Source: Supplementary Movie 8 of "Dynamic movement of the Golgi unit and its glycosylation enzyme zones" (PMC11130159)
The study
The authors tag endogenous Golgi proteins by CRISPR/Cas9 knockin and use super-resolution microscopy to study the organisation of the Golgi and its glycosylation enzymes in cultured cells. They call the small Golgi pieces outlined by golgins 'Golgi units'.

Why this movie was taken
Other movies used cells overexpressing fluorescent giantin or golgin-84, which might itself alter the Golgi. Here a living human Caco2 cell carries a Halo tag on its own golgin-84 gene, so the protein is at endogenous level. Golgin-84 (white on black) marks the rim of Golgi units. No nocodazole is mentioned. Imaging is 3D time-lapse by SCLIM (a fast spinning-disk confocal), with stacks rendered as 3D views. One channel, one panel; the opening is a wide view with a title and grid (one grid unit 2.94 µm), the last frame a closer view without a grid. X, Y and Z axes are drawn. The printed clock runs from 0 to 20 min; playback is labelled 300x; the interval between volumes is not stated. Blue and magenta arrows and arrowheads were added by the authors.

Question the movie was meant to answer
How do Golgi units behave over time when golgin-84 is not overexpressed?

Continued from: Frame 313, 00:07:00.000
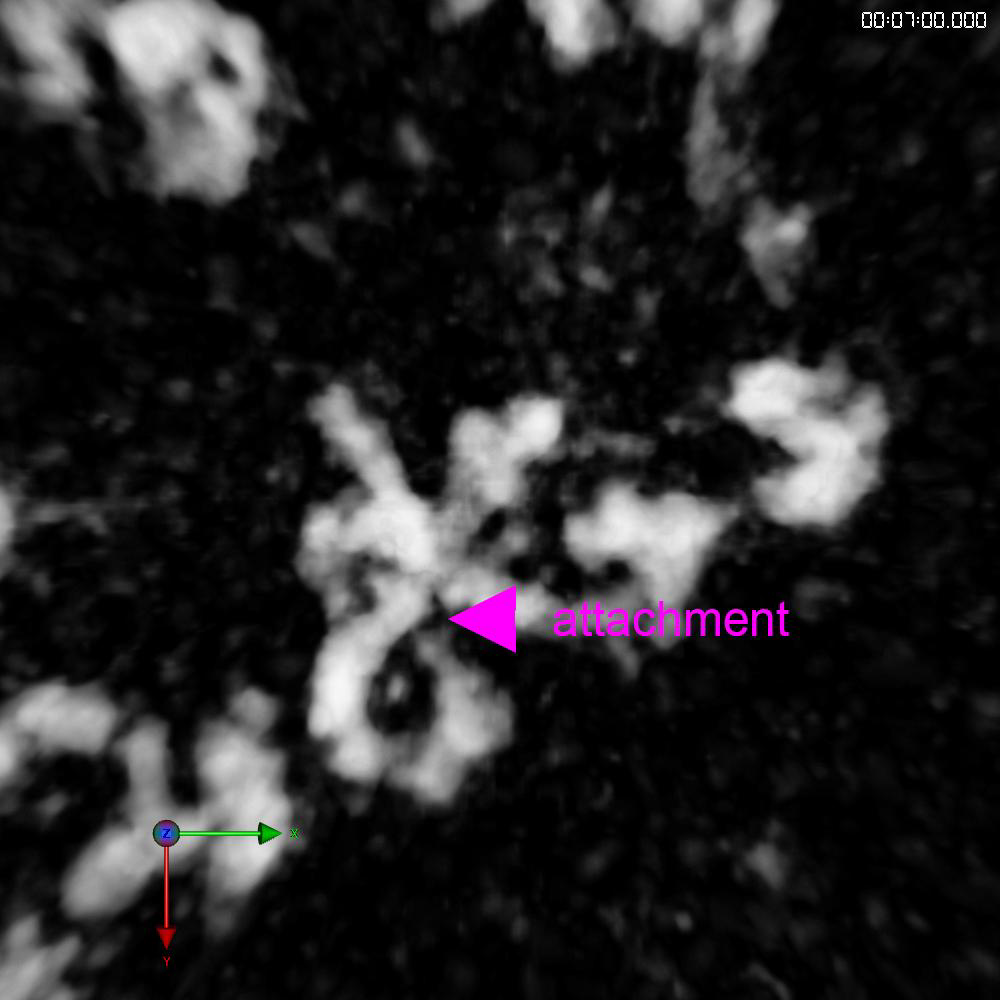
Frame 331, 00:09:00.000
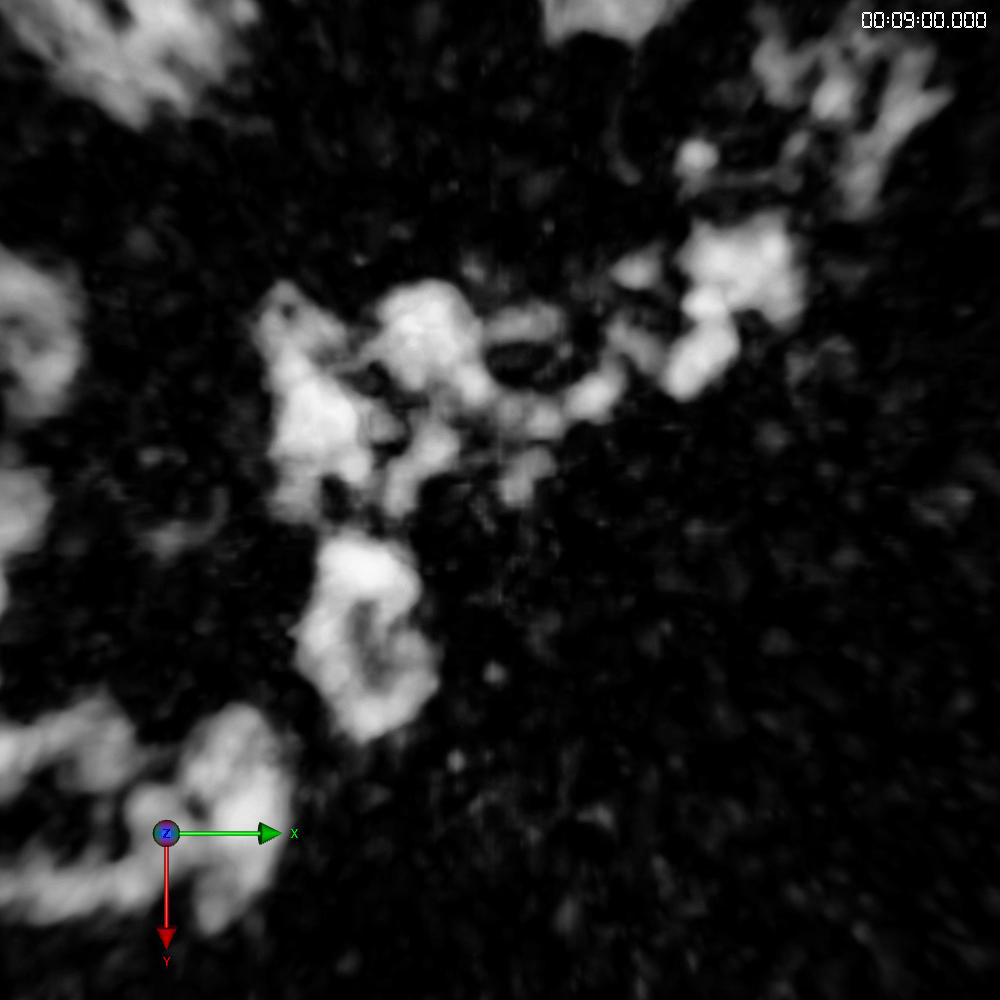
The Golgi tightens its hold on the returning ring, then loosens it within a minute, so attachment is not a one-step, lasting merger. At 8 min the ring has lost its dark centre and forms a thick, knotted golgin-84-positive column continuous with the cluster. Both have shifted the same way by somewhat under 1 µm while the donor cluster barely moves, which favours a mechanical link over overlap. By 9 min the ring is an oval with a dark centre again, joined to the cluster only by a thin contact with less than half the earlier brightness, dimmer than the neck that held it at the start. Tethers probably held the rims together without complete mixing of their membranes, although tilt could explain the closed centre. The attachment marked at 7 min therefore weakens, but full release is not seen.

The far hook likewise joins the chain around a dark opening at 8 min, then contracts into a compact mass with a short foot, leaving a beaded arc. Such beading could come from stretched, constricted rims.

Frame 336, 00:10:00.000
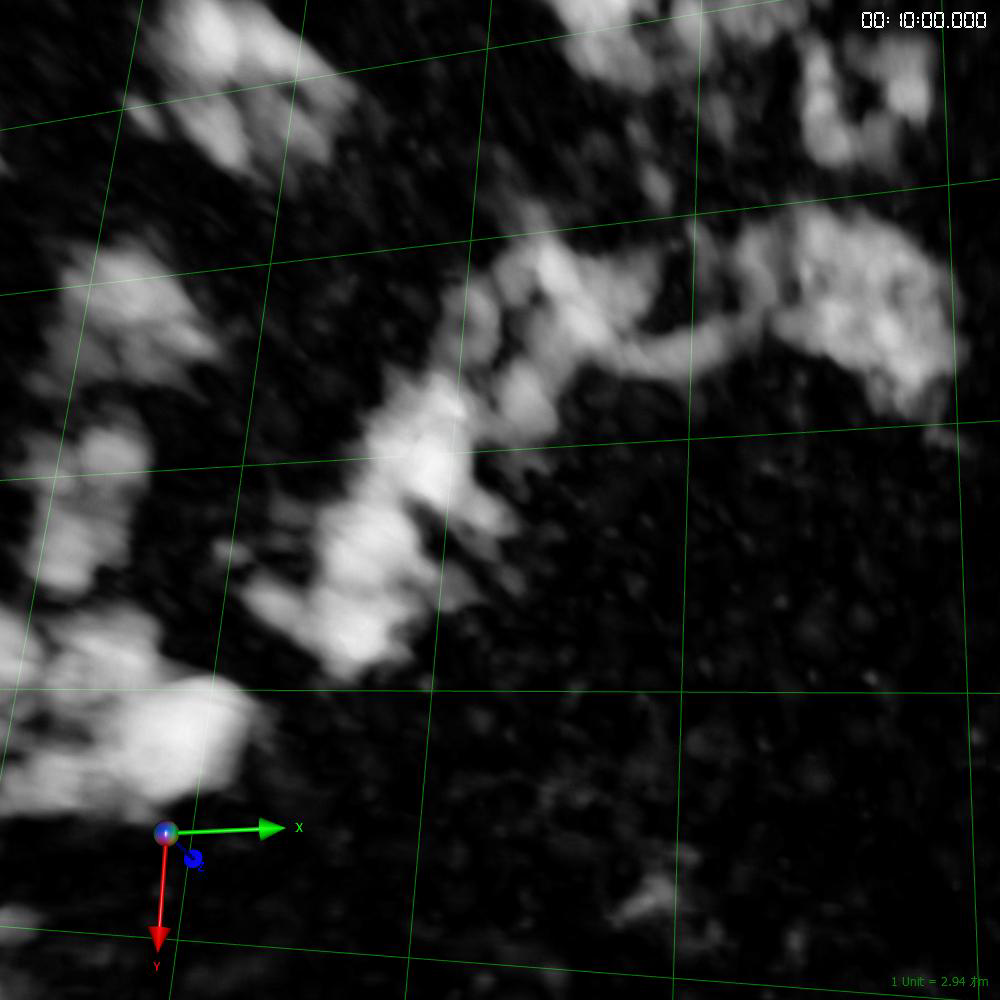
The Golgi strengthens its hold on the ring again and reconnects the chain, so the loosening at 9 min was brief. By 10 min the ring has moved about 0.6 µm toward the donor cluster, yet the cluster's lower end stays with it, and together they form a golgin-84-positive column with a small dark opening still inside the ring. A unit can apparently stay linked while keeping part of its rim, as expected if tethering or fusion begins at one edge.

The cluster's patchy masses now outline a nearly closed loop about 2 µm long, while the beaded arc has become smoother strands reaching far units that again enclose dark openings. The beading therefore did not lead to lasting breakage; membrane or golgin-84 may have refilled the thin sites, though tilt could contribute.

The clock then stays at 10 min while the volume turns, so the closing openings are not remodelling. The ring–cluster junction and the lower strand persist obliquely, favouring real contacts, but depth blur could hide small gaps, and fusion remains unproven.

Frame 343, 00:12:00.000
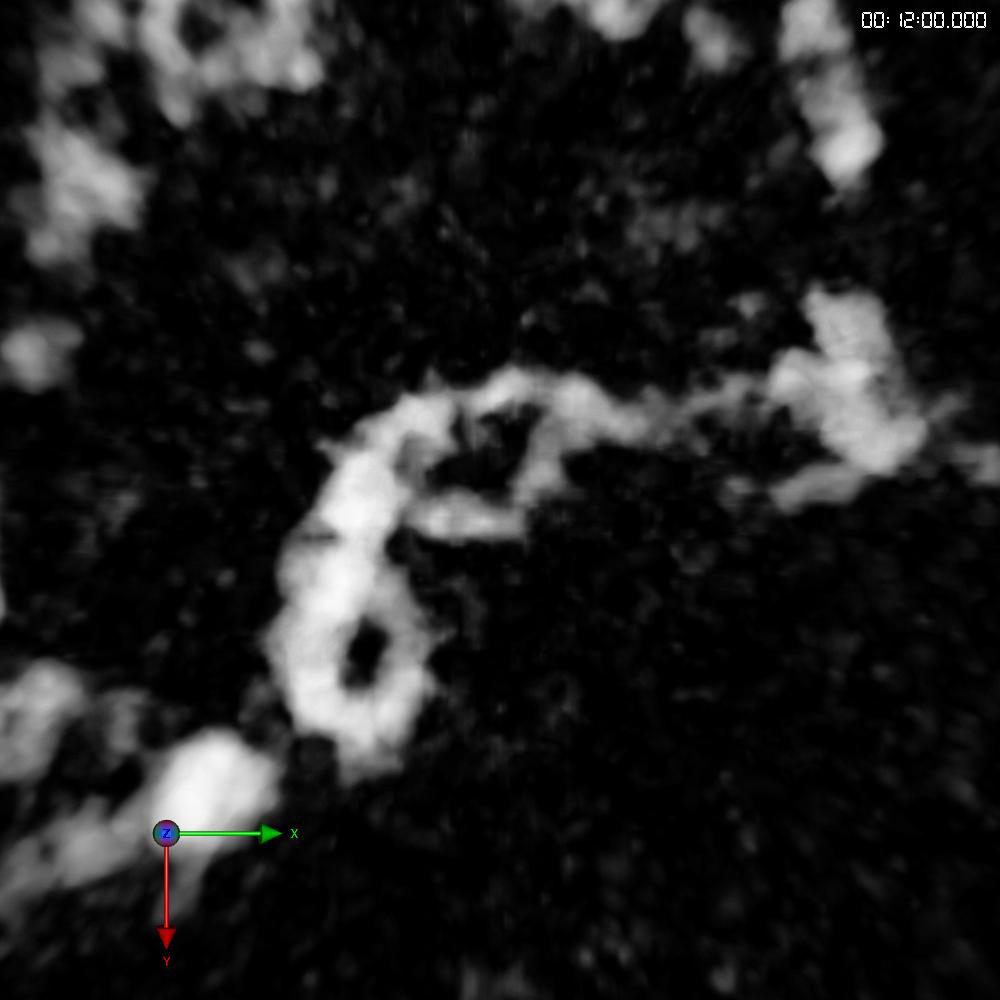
The Golgi keeps the returned ring attached while it regains its form, yet breaks and re-makes its link to the far units. Up to 10 min the volume is only turning face-on. At 11 min the ring is a compact mass with small openings, but a thick golgin-84-positive strand still runs into the cluster. By 12 min it is a clear oval, about 1.7 by 2.3 µm, with a dark centre and one side of its rim continuous with that strand. A unit can therefore be linked without losing its ring shape, perhaps because fusion is limited to the rim, though tilt could help reopen the centre.

At the other end, the two strands to the far units are lost by 11 min, leaving a rounded unit across a gap. A thin, uneven strand reaches it again by 12 min, while the unit becomes angular. Tension or fission could break such links and tubule extension restore them. The neighbouring cluster's bright mass also nears the ring, but a narrow gap remains.

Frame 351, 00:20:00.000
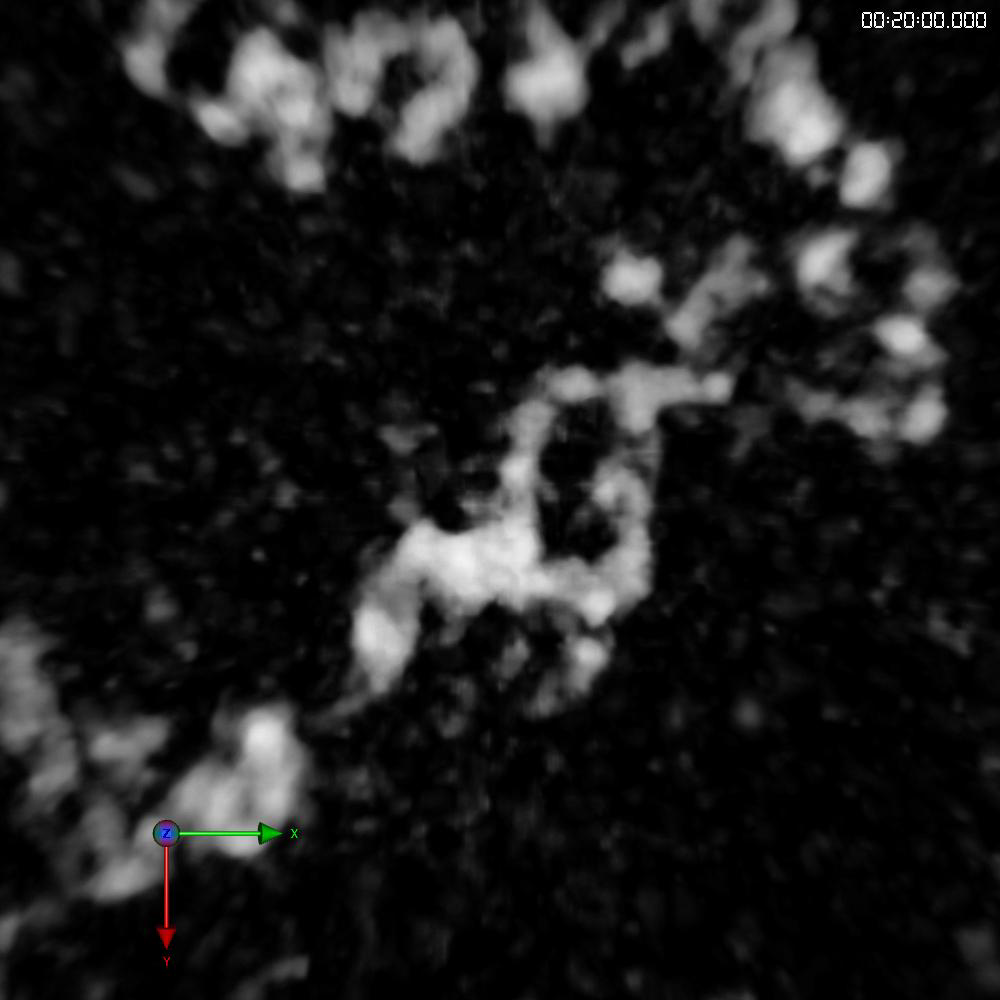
The Golgi absorbs the returned ring into the cluster, so the unit outlasts reattachment but not as a lasting ring. At 13 min its centre is subdivided, yet by 15 min it is a clear, elongated ring again, joined to the chain at one end. Within the next minute the rim gives way to golgin-84-positive knots. By 18 min these and the cluster together border one long, narrow opening; they form an open arch at 19 min and a thick bar with a tapering foot by 20 min. The small ring itself does not return, so tilt alone is unlikely; the rim probably opened and merged with neighbouring rims, though lumen mixing remains unseen.

Ring form reappears beside it: beads bridging the cluster at 19 min give way to a nearly closed loop, about 1.6 by 2.4 µm, by 20 min. It may reuse the old ring's membrane, but this cannot be traced.

The far unit breaks from the chain at 14 min, is linked again by 16 min and parts once more by 19 min, while its own outline closes and opens and ends as separate pieces, although bleaching may hide thin links. The neighbouring cluster's bright mass nearly reaches the ring at 13 min, then draws back, so proximity alone does not ensure joining.

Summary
The Golgi of this Caco2 cell works as a chain of small units, rimmed by golgin-84, that swap partners within minutes while the chain broadly persists. At 0 min many units are rings about 1.5 µm across, some joined by golgin-84-positive necks. One ring loses its neck by 1 min and stays independent until about 6 min. It rejoins at 7 min as the chain shifts toward it; the link thins at 9 min without clearly breaking and is thick again at 10 min. The ring is still clear at 15 min but is absorbed into a thick bar by 20 min, as a new loop forms beside it. In the neighbouring cluster, units break apart at 4 min and meet at 5–6 min. That cluster's top ring sends a thin strand toward an isolated unit at 4 min, withdraws, stretches again, detaches at about 11 min and joins that unit by 12 min. Together they form a ring nearly 3 µm wide by 15 min, which reopens by 16–17 min. Motors, golgin tethering, and membrane fission and fusion probably drive these exchanges, but none was tested here.

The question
The movie answers the question partly. It clearly shows that units at endogenous golgin-84 level move, detach, attach, deform and change partners, so overexpression is not needed. The best evidence is the lower ring: linked at 0 min, separate by 1 min, linked again at 7 min and merged into the cluster at 20 min. The transfer, completed by 12 min and seen from two directions, supports real exchange. Fusion is less certain, because a rim marker cannot show lumen mixing, and tilt, depth blur and dimming can mimic or hide links. Only one cell is shown, one volume per minute, with no overexpressing cell beside it, so rates cannot be compared.

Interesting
First, the transferred unit reaches its partner's edge or nearly so at 4 min, is pulled back, and crosses only after its link to the donor has thinned at 10–11 min. Release from the donor, or capture by the acceptor, may limit exchange more than transport does (moderate confidence). Dynein inhibition, microtubule depolymerisation, BARS depletion or laser cutting of the stalk, with faster imaging, could test this.

Second, contacts are often brief: the bar meets the far units for a couple of minutes at most, the returned ring's link thins after joining, and the far unit breaks from the chain and relinks repeatedly. Tethering may be reversible and separate from fusion (moderate confidence). Photoactivating a luminal Golgi protein in one unit would show whether content passes before rims merge.

Third, a unit can stay a ring while free, and while linked at 12 min, although its golgin-84 rim looks uneven, with a weak, notched side. Bright arcs could be favoured docking sites, or simply reflect tilt or uneven labelling (low confidence). Imaging golgin-84 with COPI and a second rim golgin, followed by correlative electron microscopy, could distinguish these.

